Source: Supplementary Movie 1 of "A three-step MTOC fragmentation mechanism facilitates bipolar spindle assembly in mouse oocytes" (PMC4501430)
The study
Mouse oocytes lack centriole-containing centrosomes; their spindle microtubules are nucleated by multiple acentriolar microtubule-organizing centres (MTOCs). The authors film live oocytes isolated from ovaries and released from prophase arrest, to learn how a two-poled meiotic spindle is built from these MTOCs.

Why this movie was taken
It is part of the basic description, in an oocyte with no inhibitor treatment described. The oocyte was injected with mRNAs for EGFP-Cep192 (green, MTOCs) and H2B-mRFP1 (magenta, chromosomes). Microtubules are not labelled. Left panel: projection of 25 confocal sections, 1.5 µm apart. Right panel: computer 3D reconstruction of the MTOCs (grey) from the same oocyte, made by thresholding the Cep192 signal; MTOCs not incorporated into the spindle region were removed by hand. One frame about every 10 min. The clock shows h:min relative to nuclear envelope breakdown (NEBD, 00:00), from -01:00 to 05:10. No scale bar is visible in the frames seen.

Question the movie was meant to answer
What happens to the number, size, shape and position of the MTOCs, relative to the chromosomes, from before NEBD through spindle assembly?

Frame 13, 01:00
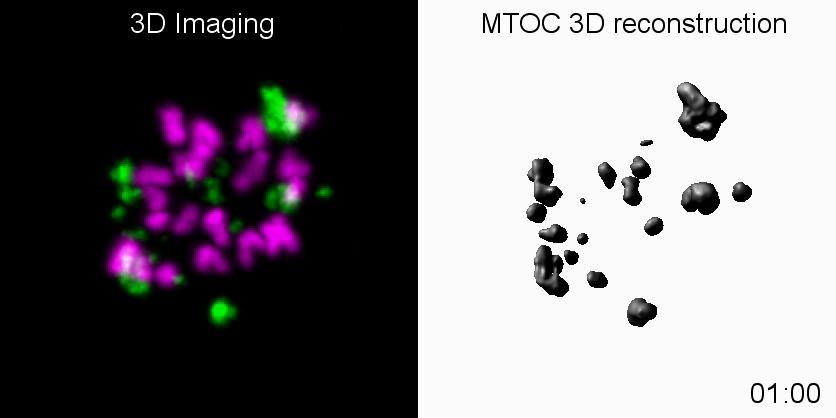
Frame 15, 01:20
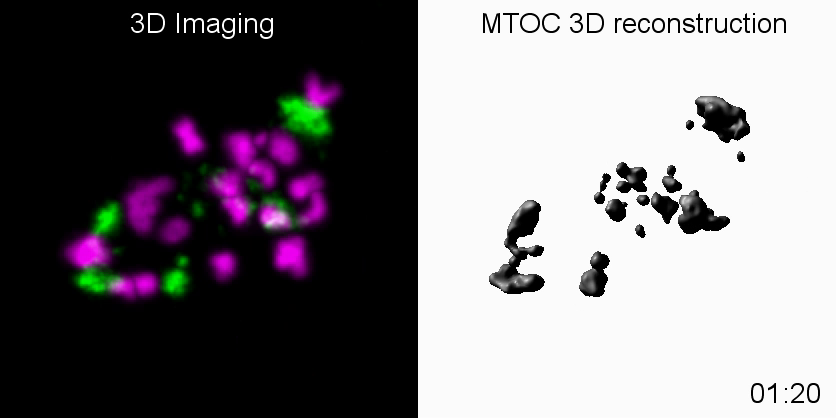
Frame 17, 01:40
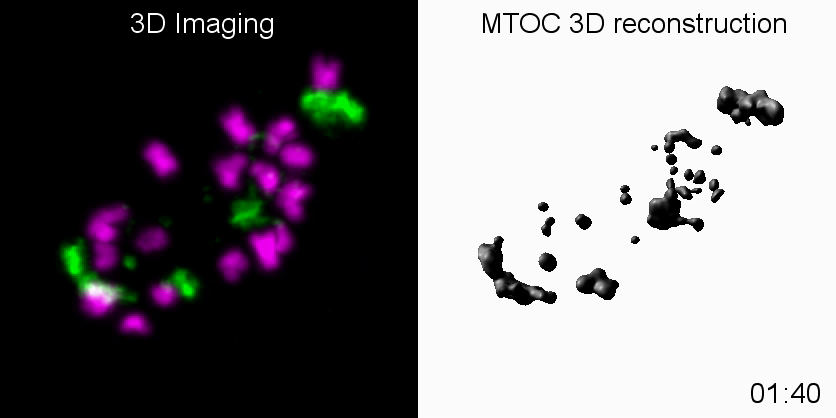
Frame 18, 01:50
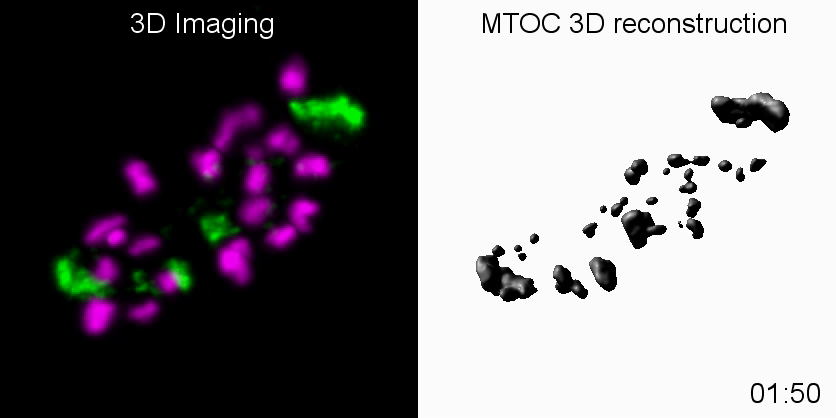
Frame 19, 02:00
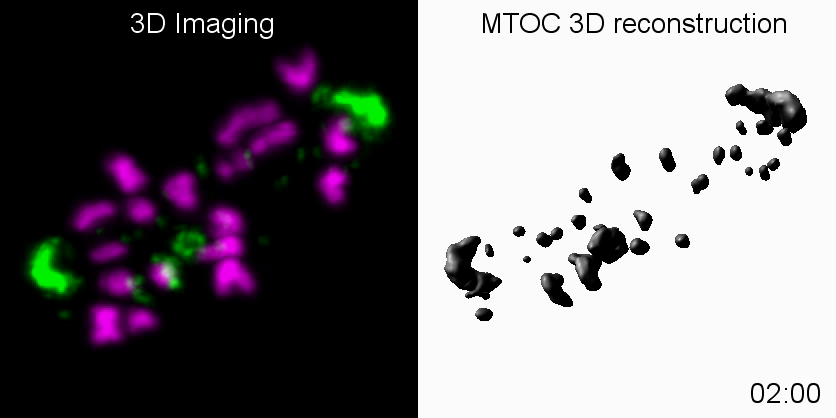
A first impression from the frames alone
A bivalent sits on the outer side of each nascent pole for about an hour. Seen: from 00:50 one bivalent stays against, then beyond, the large end MTOC. It moves outward with that MTOC until about 02:00 and is inside by 02:10. At the opposite end, a bivalent overlaps the arc or lies in its outer edge from about 00:40 to 01:40. Known: other work on mouse oocytes places chromosomes on the surface of the early microtubule mass, so outlying chromosomes are expected. Inference: travelling with the end MTOC for so long suggests a physical link, through kinetochore microtubules or arm contact. Alternatively, chromatin-generated RanGTP may locally favour microtubule growth around the MTOCs that become poles. A chromosome-associated MTOC would then be more likely to become a pole, which the notes do not consider.

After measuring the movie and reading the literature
Chromosome pair slides around one forming spindle pole
In one mouse egg cell, one chromosome pair spent about 40 to 50 minutes on the outer side of one of the two forming spindle poles and slid around it before moving back inward, probably by riding on the surface of the young spindle.

In mouse oocytes many MTOCs are sorted into two poles while twenty bivalents spread and then gather at the equator. The first reader saw a bivalent on the outer side of each forming pole and suggested a physical link, or that chromatin helps choose which MTOCs become poles.

The sighting holds at one of two poles, in one oocyte. At the upper right the bivalent's centre is beyond the end MTOC from 00:50 to 01:40, farthest at 01:20, and is alongside by 01:50 rather than outside until 02:00. At the lower left a bivalent overlaps the MTOC arc but is not clearly outside; it emerges on the flank.

The bivalent does not keep a fixed place. Between 00:40 and 02:00 its bearing around the MTOC turns from -98 to +124 degrees, across the outer face, and from 01:00 the separation grows from 15 to 72 px. That argues against a lasting tether, though a loose sliding contact remains possible.

Getting outside the MTOCs seems ordinary. In Movie 2 one bivalent starts beneath a continuous MTOC ribbon and is outside by about 00:52; its identity after that is likely but not certain. In Fig. 3d MTOCs surround the chromosomes at NEBD, and under monastrol the chromosomes later surround the MTOC mass, without any second pole. Fig. 5g shows chromosomes on the rim of the microtubule mass. A later paper summarizes earlier work as congression along the spindle surface. The best account is that this bivalent moved over the surface where a pole was forming. The force is untested: no motor is labelled, nor microtubules in these two movies.

Pole choice by bivalents gains no clear support. Chromatin lies slightly closer to MTOCs than in rotated patterns in all five frames, but not significantly. One heavily overlapped MTOC became central fragments, and one without overlap joined a pole. One oocyte cannot refute the idea.

Against the reading: the images are projections, early overlap reaches 70%, and spindle tilt could produce part or all of the outward offset. The other control oocyte with both labels shows no bivalent clearly beyond its end MTOCs at 0:40, in a single still.

The event is visible in Fig. 1a at 1:20 without comment in passages searched. Chromosomes behind poles are well known in mitosis. What may be new is only this path around an acentriolar pole; two key earlier studies were not read.

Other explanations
1. Projection tilt: the bivalent lies on a flank above or below the MTOC and a tilted axis throws it outward. About 0.2 as the whole account. For: 45-70% overlap in f12-f14; pole-to-pole projected length grows 204 to 353 px, so tilt and growth cannot be separated. Against: edge 22 px beyond the MTOC at f15 with smooth passage through bearing 0. Not excluded.
2. A lasting tether of this bivalent to this MTOC (first reader): about 0.07. For: contact in f12-f17 while the end mass moves outward. Against: bearing swings over 200 degrees, separation grows steadily, contact is lost. A loose sliding attachment is not excluded.
3. Bivalent-associated MTOCs preferentially become poles (first reader, RanGTP): about 0.03. Test run: MTOC pixels within 5 px of chromatin 0.32, 0.47, 0.34, 0.30, 0.37 in f12-f16, against rotated means 0.29, 0.29, 0.25, 0.23, 0.18; rank 0.30, 0.12, 0.20, 0.19, 0.11. All five lie above the rotated mean, in the direction of the hypothesis, but none is significant and frames are not independent. The right-hand MTOC (41%, 17%, 70%, 66% overlapped in f13-f16) moved inward and fragmented instead of becoming a pole; the left MTOC with 0% overlap in f12-f14 (gap 1-2 px, so close) joined the lower-left pole. Weak evidence against, n = 1 oocyte.

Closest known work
Nearest opened: PMC12457643 (passages): mouse oocyte chromosomes congress along the spindle surface to the rim of the future equator, forming the prometaphase belt (citing Kitajima 2011); also images CEP192 with H2B. Same: surface route. What is left here: one bivalent's path over the outer face of one nascent pole MTOC, with timing.
PMC9101661 (passages): mitotic polar chromosomes often behind the pole, later aligned. Same geometry; centrosomal somatic cells.
PMC13258745 (not opened; abstract): chromosomes behind mitotic poles interact less efficiently with the spindle.
PMC4319955 (passages): kinetochore tracking, belt at about 2.5 h in mouse oocytes; no pole-side bivalent in passages read.
PMC7253481 (passages): kinetochores promote bipolarization through Ndc80/Prc1; not MTOC-bivalent pairing.
PMC5797964 (passages) and PMC12214816 (passages): inside-out assembly and bipolarization timing; not this event.
Kitajima 2011 and Schuh & Ellenberg 2007 were not read and may show it.

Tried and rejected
Principal-axis ranking of segmented objects merges touching bivalents and missed some; the pole-to-pole axis in a check replaced it for the upper-right end. Chromatin-MTOC rotation test: small excess in 5 of 5 frames, not significant. Movie 7: no chromosomes. Grey 3D panel: no chromosomes, no depth. A check failed on a software option; rerun as a check. I tried to explain the Movie 2 position jump at f39-f40 by whole-image shift; that failed (8 of 22 px).

